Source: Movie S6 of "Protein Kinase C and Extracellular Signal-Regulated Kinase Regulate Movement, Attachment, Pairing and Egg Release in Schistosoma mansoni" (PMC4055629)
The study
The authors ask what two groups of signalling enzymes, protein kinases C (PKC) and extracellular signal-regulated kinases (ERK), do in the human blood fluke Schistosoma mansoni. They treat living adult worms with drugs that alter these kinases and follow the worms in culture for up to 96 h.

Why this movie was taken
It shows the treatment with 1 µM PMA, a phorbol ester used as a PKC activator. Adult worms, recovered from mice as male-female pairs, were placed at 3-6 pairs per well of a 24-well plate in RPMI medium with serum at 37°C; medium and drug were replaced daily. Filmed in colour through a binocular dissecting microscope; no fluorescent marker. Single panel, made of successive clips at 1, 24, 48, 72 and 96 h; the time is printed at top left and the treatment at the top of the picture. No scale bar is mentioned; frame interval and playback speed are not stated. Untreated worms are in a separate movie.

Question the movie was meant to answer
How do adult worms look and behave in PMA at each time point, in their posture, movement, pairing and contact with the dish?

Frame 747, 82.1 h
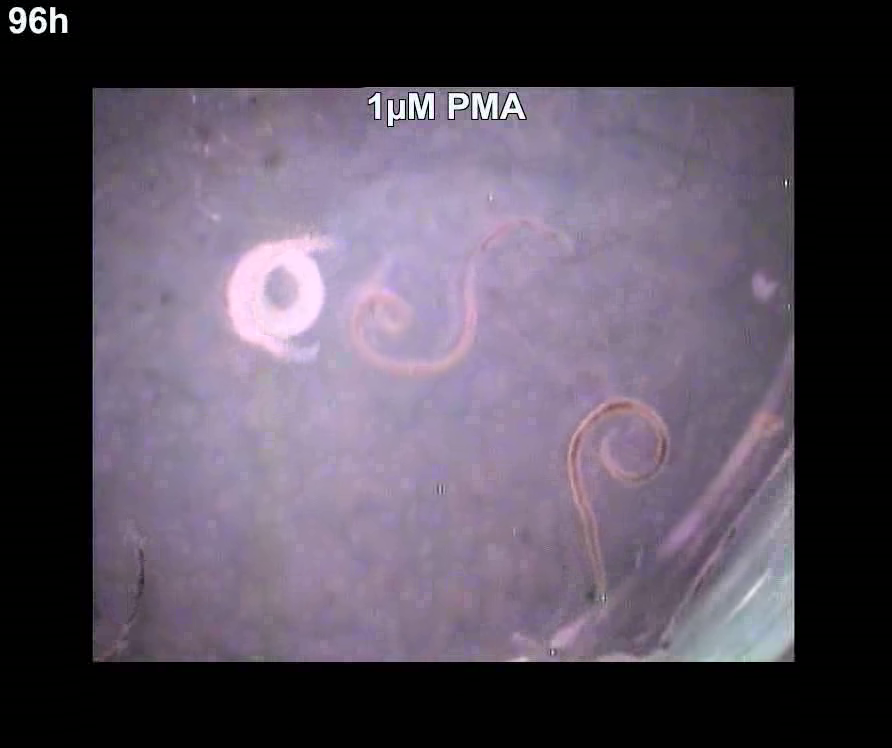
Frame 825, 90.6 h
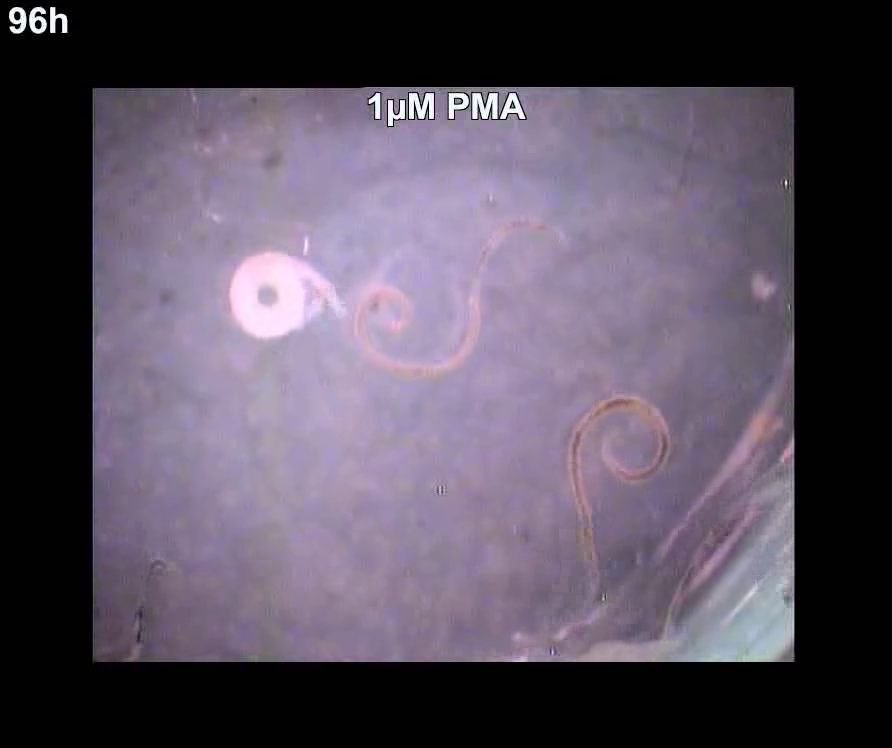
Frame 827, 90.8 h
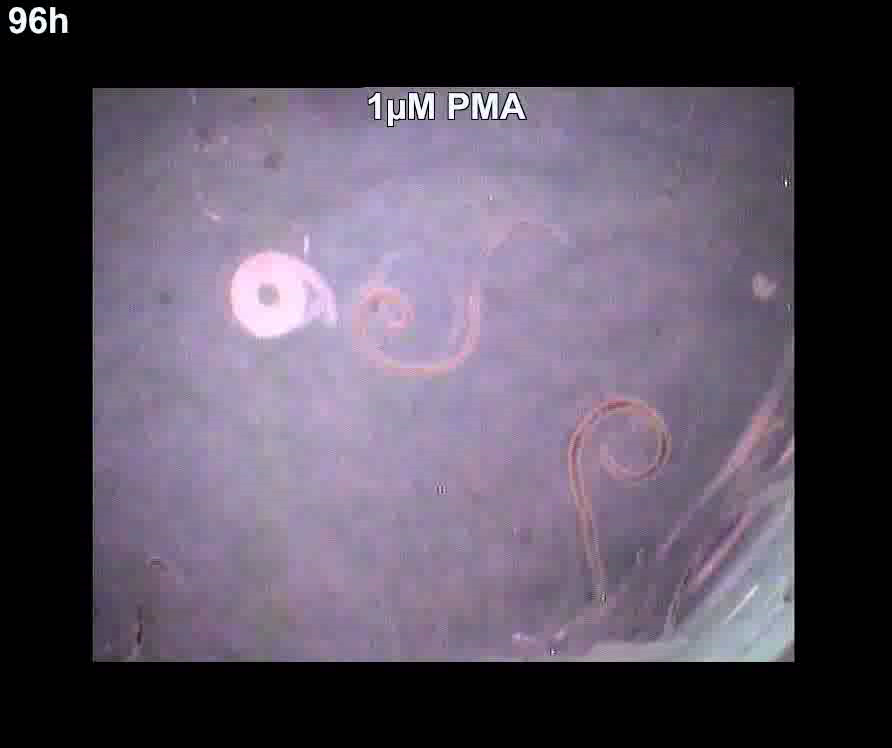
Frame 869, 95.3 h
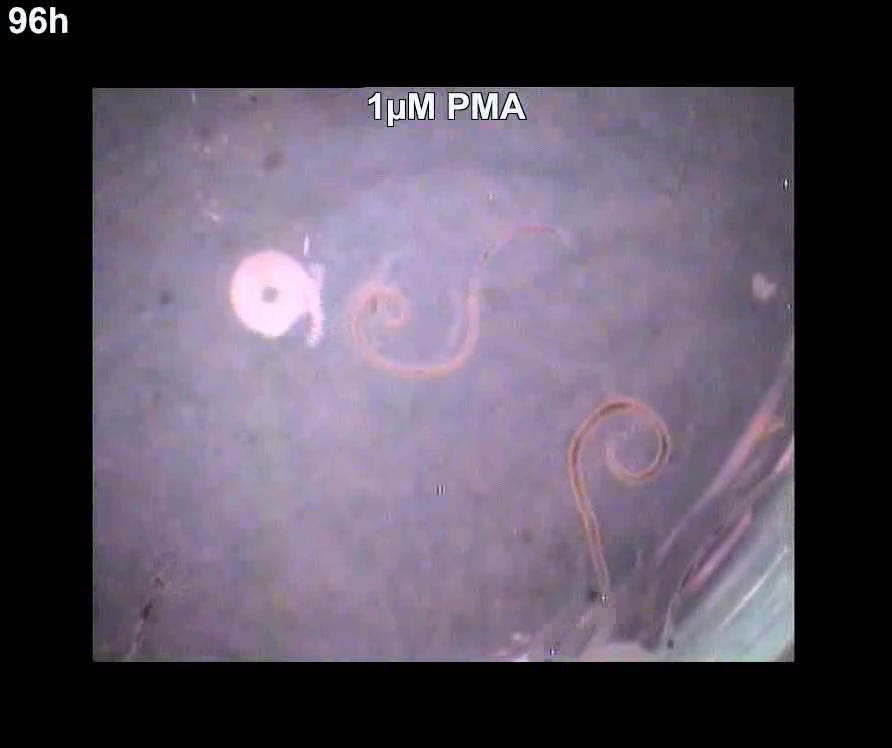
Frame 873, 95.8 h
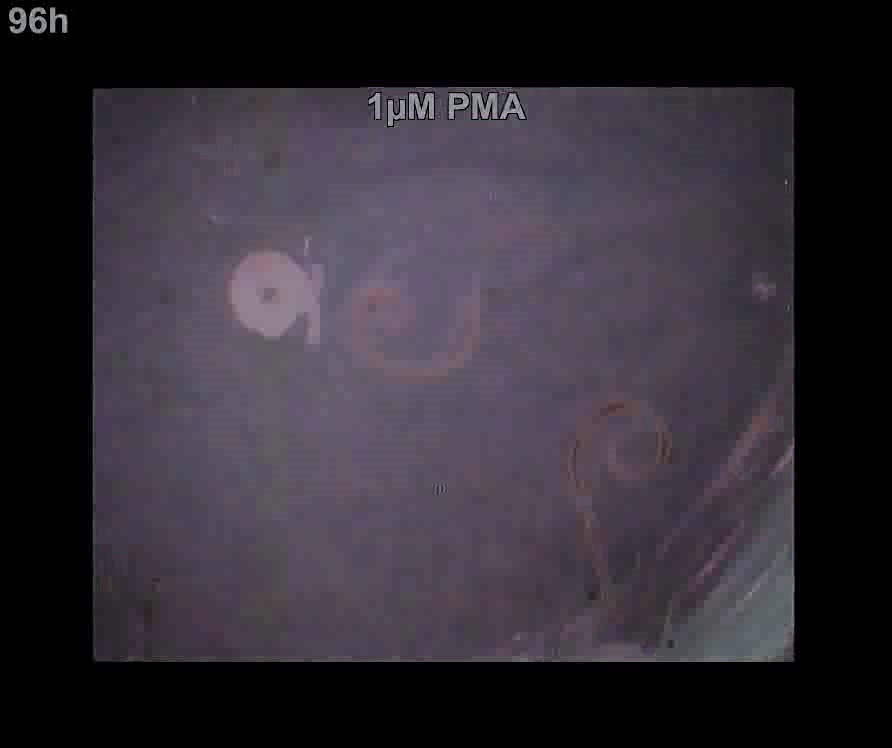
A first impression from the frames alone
The 72 h and 96 h clips look like one continuous recording, so 96 h may have no independent footage. Seen: across the label change, the heart-shaped speck, the small bright spike above the male, the well wall and both females' coils stay in place. The male carries a similar ring and trailing end through the change, with only a sub-body-width jump. Background: medium and drug were replaced daily, which should displace unattached worms and debris. Inference: a labelling or editing error, or one clip split in two, is more likely than a 24 h gap. Any claim of persistence or progression to 96 h from this movie is therefore unsupported.

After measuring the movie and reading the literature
72 h and 96 h clips show one session
In the movie of drug-treated blood flukes, the parts labelled 72 and 96 hours are almost certainly two pieces of one filming session with only a brief gap, so one of the two days is not shown.

The decisive test, raw file timestamps, was not available, and no recording of a well truly left in place for a day exists here for comparison. What follows rests on the pictures.

Detached flukes drift and writhe, and daily replacement of medium should move them, so views of a well a day apart should differ in framing, debris and posture. In ten panels from four movies, 39 of 40 label changes do switch scene (zero-shift correlation 0.08 or less). Some may also switch wells. The exception is PMA 72 to 96 h.

Between frames 701 and 703 the picture changes by 2.94 grey levels, against 25-36 at earlier label changes. Whole-picture texture correlates at 0.64, against 0.67 and 0.71 within single clips. The heart-shaped speck matches at 0.993 with a shift under 0.3 pixel. This is not a camera pattern, since those areas do not match the 1, 24 or 48 h clips. It is not a compression ghost, since the structures survive the refresh at frame 827.

The worms also nearly keep their postures, but not exactly, and this counts against an uncut recording. The male's centroid jumps about 11 pixels. The jumps equal the typical change over about 40 file frames in the male, 40-60 in the females and 80-100 in the lower-left corner worm; no 24-frame interval reached the corner worm's jump. The first reader's "one continuous recording" should therefore read "one session with a short piece missing". Posture drift is not strictly monotonic, yet the forward join is closer than the reversed one in all four worms.

No second instance appeared: 0 of 9 other panels at this boundary, the next-best of 1225 clip pairs was a different scene, and Movies S2 and S5 do not show the PMA scene.

Methods say media and drug were replenished daily, and the caption promises filming at both times. A labelling or assembly slip is the simplest inference, but cause, intent and which time label is right are untested.

The consequence is narrow. This movie cannot show change or persistence between 72 and 96 h, including the male's tightening into a ring. The plots give different PMA values at those times from four experiments, so they are not copies of one time point; whether this footage contributed is unknown. The sections I read do not mention it. Reused imagery under different labels is a known publication error, described for figures in PMC4941872. This single instance is the only new part.

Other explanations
1. True 24 h gap, plate left in place. For: the labels, and a jump in all four worms. Against: Methods give daily replenishment and 37 °C/5% CO2 culture; framing and lighting preserved; free worms nearly keep posture. About 0.03.
2. Compression carry-over of old background. For: low-bitrate AVI and no full refresh at 703. Against: features survive the refresh at 827; earlier cuts redraw. Below 0.01.
3. Fixed dust or sensor pattern. For: a small "||" mark looks fixed in every 72/96 frame inspected. Against: near-zero match with the 1, 24 and 48 h clips. Below 0.01.
4. Label switched at the wrong frame with a real 96 h scene elsewhere. Against: no other scene change from 527 to the fade at 871; the 827 event is a refresh (floor r=0.81). Below 0.01.

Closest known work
PMC4941872 (opened, passages): survey of inappropriate image duplication, including panels with overlapping areas of one specimen shown as different conditions; simple duplications are judged most likely honest errors. Same kind of problem. Different: figures rather than time-labelled video. What is left as new is only this one instance.
PMC4055629 (opened): the source; does not report it in the passages read. A title search found no correction; journal comments outside PMC were not checkable.
PMC3542114 (opened by word search only, no matches): related PKA study of adult worms, not about footage reuse.
PMC12423325 and PMC13144674 (not opened): image-reuse corrections, figures only.

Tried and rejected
First region correlations were invalid because windows included the black border; redone. Replay of earlier frames: rejected, nearest matches of 703-711 follow them. Reversed order of the two clips (869 then 535): differences are larger in all four worms (4.37, 5.36, 5.46, 10.70 vs 2.36, 2.70, 4.45, 9.22), so forward order is favoured, only weakly by the male and corner worm. Strictly monotonic posture drift: not upheld; female 1 and the corner worm at 727-751 are closer to 535 than 701 is. My earlier gap estimate of 10-50 frames was too short for the corner worm. The next-best clip pair (0.225 of 1225 pairs) was viewed and is a different scene.

